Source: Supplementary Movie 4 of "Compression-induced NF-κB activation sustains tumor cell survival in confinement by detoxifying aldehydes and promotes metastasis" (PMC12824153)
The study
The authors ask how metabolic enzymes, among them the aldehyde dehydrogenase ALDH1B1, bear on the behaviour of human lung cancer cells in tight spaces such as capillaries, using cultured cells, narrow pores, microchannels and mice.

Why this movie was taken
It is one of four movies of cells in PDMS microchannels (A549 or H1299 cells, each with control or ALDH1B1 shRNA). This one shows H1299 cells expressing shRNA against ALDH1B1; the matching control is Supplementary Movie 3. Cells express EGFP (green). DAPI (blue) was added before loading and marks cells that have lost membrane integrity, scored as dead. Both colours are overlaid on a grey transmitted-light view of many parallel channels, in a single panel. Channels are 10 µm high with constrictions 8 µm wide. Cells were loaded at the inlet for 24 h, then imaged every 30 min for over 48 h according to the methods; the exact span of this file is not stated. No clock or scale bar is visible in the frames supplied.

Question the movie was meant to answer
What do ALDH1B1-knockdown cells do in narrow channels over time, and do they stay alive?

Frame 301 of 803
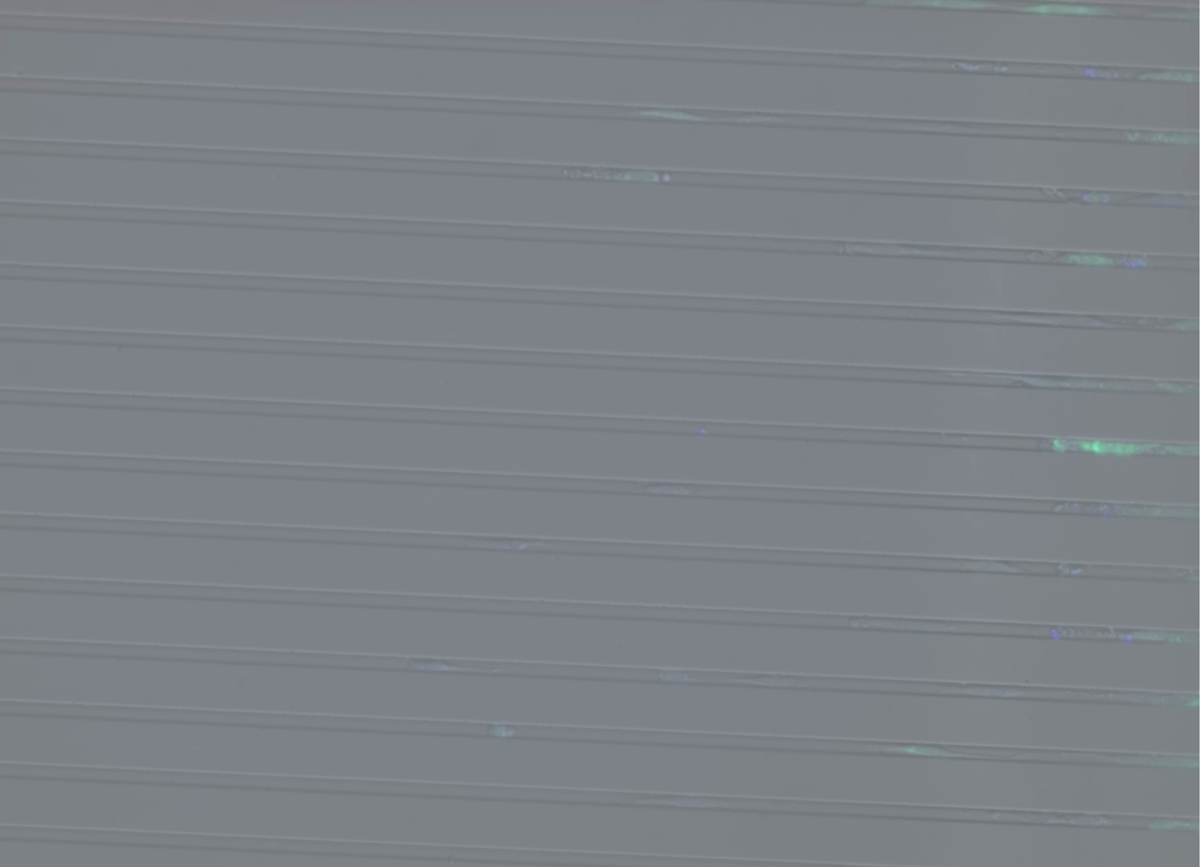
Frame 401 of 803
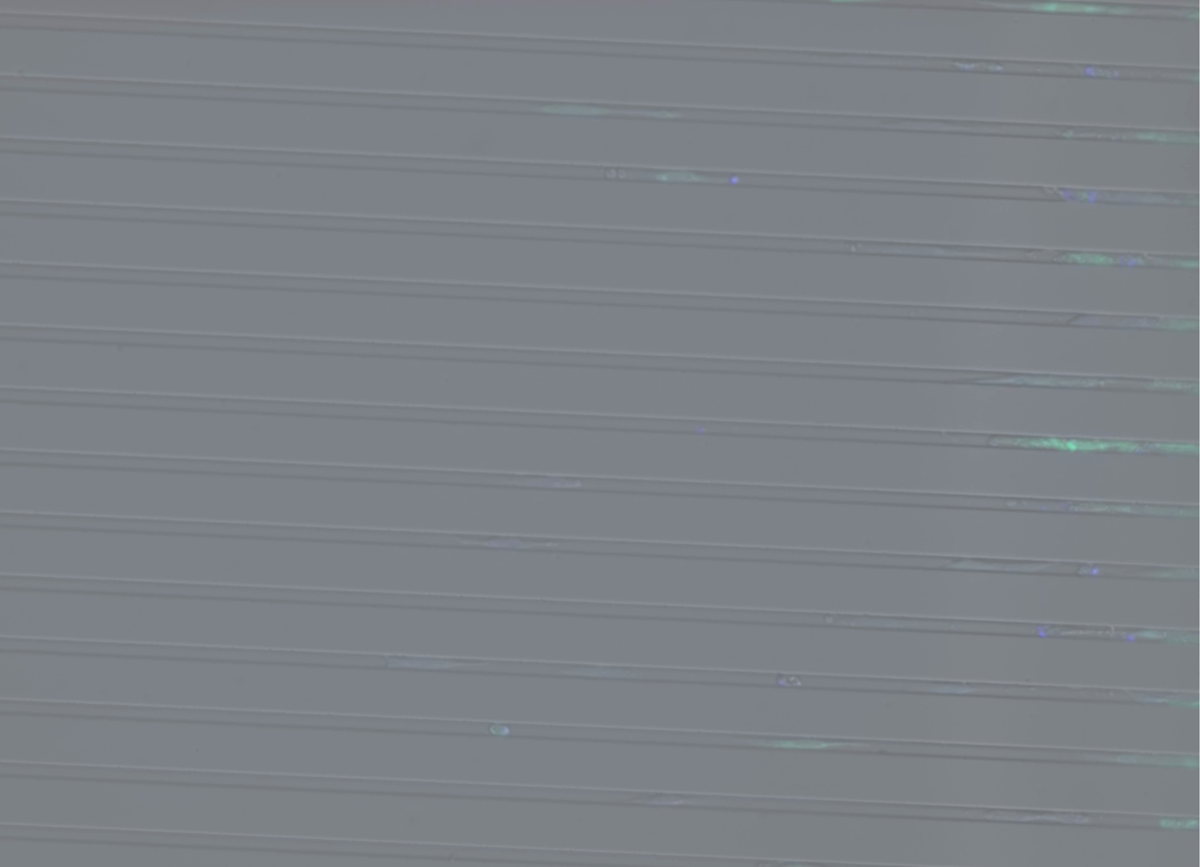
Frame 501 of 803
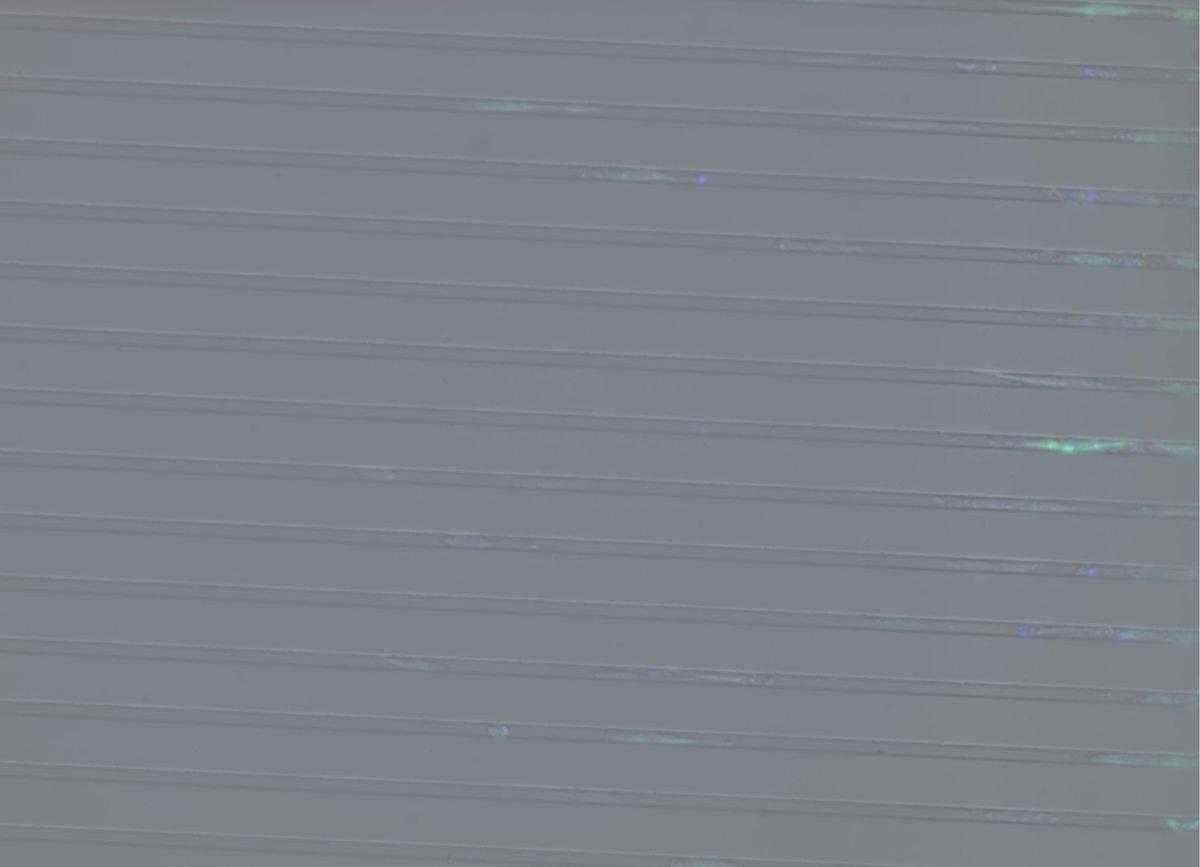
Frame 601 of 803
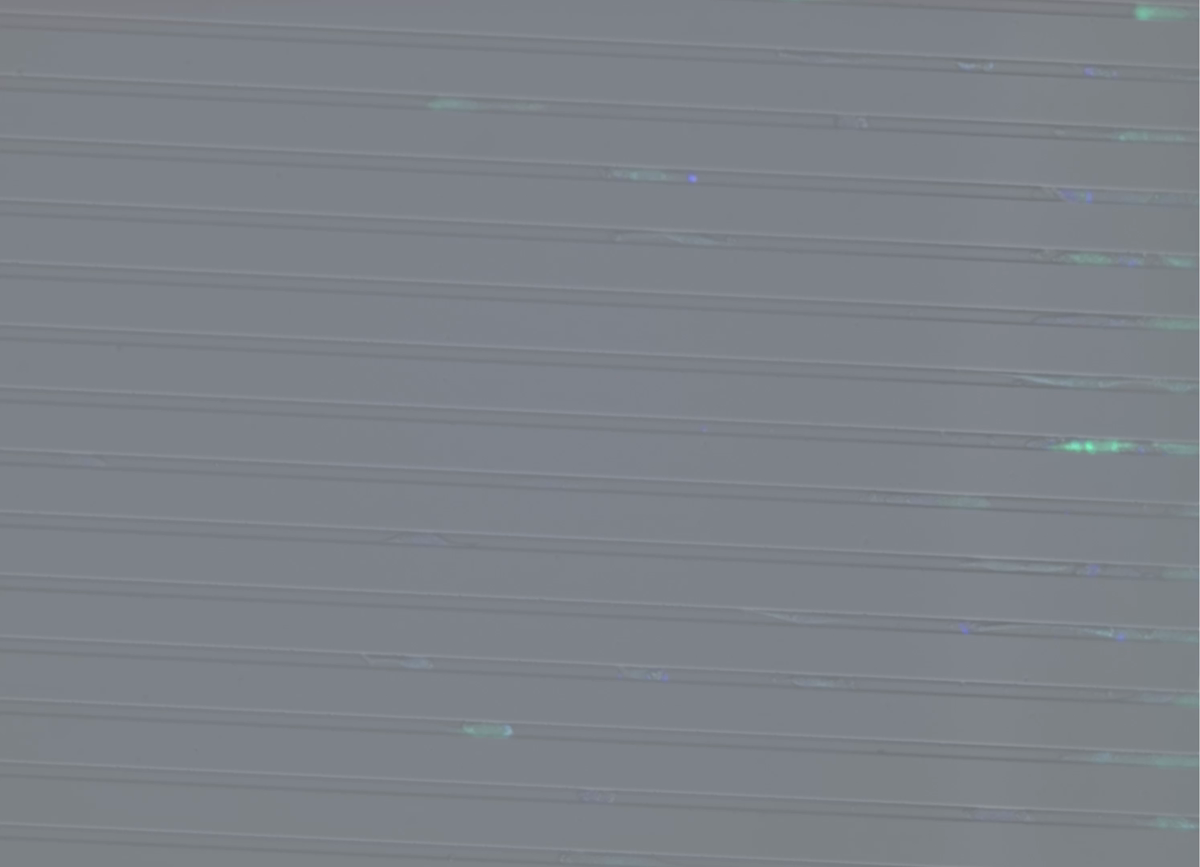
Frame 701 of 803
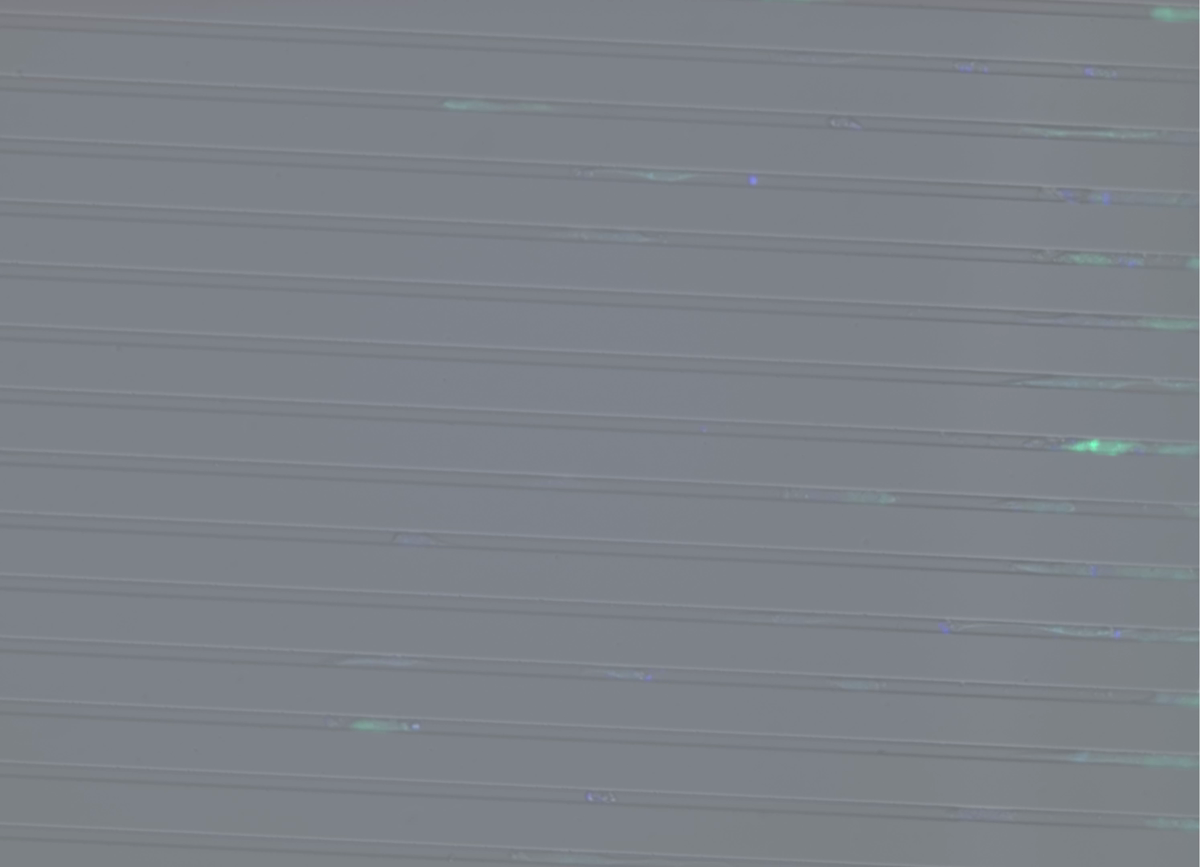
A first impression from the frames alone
Living scouts pass a dying neighbour and then tow its DAPI-bearing remnant forward and backward. Seen: in two separate channels a moving EGFP cell meets a dying cell, gets beyond it in a lumen barely wider than a cell, and ends with the DAPI-positive remnant at its rear. The remnant then follows the scout in both directions, in one channel with a thin strand visible in the gap at times. Pushing cannot explain forward travel behind a cell. Inference: adhesion, a retraction fibre or partial engulfment links the two. If common, cancer cells in capillary-sized spaces could clear or carry corpses, and the load may affect later movement, since both carriers reverse at the end. Entrained fluid is a weaker alternative.

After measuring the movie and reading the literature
Confined cancer cells drag dead neighbours along
In three channels of one movie, a lung cancer cell slipped past a dead neighbour and the dead cell's DNA-stained remains then followed it backward or forward, apparently stuck to the cell's rear, although other corpses were only pushed, stayed still or were left behind.

When a cell dies in a narrow tube, it might be expected to block the cells behind it. In this movie living H1299 cells get past dead neighbours in three channels, and in all three the DAPI-positive remains then follow. The cases were picked by eye, so they show that this happens, not how often. What joins cell and corpse is untested: there is no membrane label, no cut and no fluid tracer.

The file holds 64 distinct time points, with at most 1 px of stage jitter during the event. In the upper channel a green cell and a fainter neighbour collapse together; the neighbour's DAPI part crosses to the rear while its vesicles stay ahead. In the lower channel a rounded corpse that had stayed within 2 px is overrun. A third case, not in the first report, lies at y=609: a corpse still at 1120 px is passed and then trails 63 px leftward, with the next cell too far back to push it.

Step displacements of remnant and cell agree at zero lag: r=0.78 over 42 steps (upper) and r=0.94 over 14 (lower), against shifted-series maxima of 0.33 and 0.06. In the upper channel the bead also went left in 12 of the cell's 16 leftward steps, and texture consistent with a strand filled the gap at 23 of 31 time points. It failed at 8, including an early run when the bead moved outward, so the tail is not always demonstrable.

Bulk fluid is unlikely: the lower corpse did not move as its carrier approached by 52 px, only when the tip reached it, and a second fragment stayed in place as the carrier withdrew. Engulfment does not fit the upper bead, up to 101 px from the cell's centre, but remains possible in the other two. Late rightward motion may be pushing.

Evidence against a general rule is plain. Several corpses stay still, one in Movie 2 is pushed, and one in Movie 1 barely follows when its neighbour turns away. No clear overtaking and towing was found in the other three movies, though corpses move with cells in contact in Movies 1 and 2; Movie 3, the matched control, is too crowded. No role for ALDH1B1 can be claimed.

The paper cites these movies only for increased death, and no figure opened shows the channels. The nearest paper opened describes epithelial arms pushing apoptotic cells in zebrafish. What is left as new is pulling behind a crawling cancer cell under confinement.

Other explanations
1. Entrained fluid or piston: about 7%. For: a rounded green body in Movie 3 travels fast before turning DAPI positive. Against: the lower corpse did not move as a cell approached by 52 px, and a second fragment stayed at 329 px as the carrier left. Those bodies might be wall-stuck, so this is strong but not final. No fluid tracer exists.

2. Pushing only: about 5% as a full account. Fits rightward phases, and Movie 2 y=570 (corpse at 899 px, driven right from 507) and y=240. Does not fit leftward trailing in three channels.

3. Engulfment or partial wrapping: under 5% upper (centres up to 101 px apart), about 20-25% in the other two channels. Movie 2 y=515 shows DAPI bodies bounded by cytoplasm, compatible with uptake.

4. Bead shed by the carrier: about 5% upper, where the origin rests on two overlapping time points; excluded in the lower and third channels, where the corpse exists before it is passed.

5. Drift or repeated frames: excluded.

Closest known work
PMC13522565 (passages read), the nearest opened: zebrafish epithelial arms push apoptotic targets and disperse them, and phagocytic cups adhere to and engulf them. Same: living non-professional cells move corpses with protrusions. Left as new: trailing of a remnant behind a crawling cancer cell after overtaking in a channel.
PMC7864402 (passages read): human tissue cells engulf necrotic neighbours in confluent layers. Same: attachment to dead cells of the same kind. Differs: no transport, no confinement.
PMC3728300 (listed in a check, not opened): CD14 tethers apoptotic cells to non-myeloid cells.
PMC5161303 (listed in a check, not opened): colliding living cells on stripes may reverse, stick or walk past each other.

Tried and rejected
A strict colour threshold missed dim remnants; a smoothed one recovered them. A batch measurement gave no output and was rerun. Movie 3: few isolated DAPI bodies; a static corpse is lost against a reversing cell and blue specks then move with the cell file, suggestive only. Movie 1 y=593: debris and cell zigzag in contact, r=0.80, push and pull not separable. Main y=671: corpse pieces flank a cell; by eye only. Main y=547: DAPI body between cells moves both ways, carrier unclear. Main y=175 entrance pair: one piece shifts right, the other stays. The strand test measures texture, not attachment. No comparison of knockdown with control is possible.

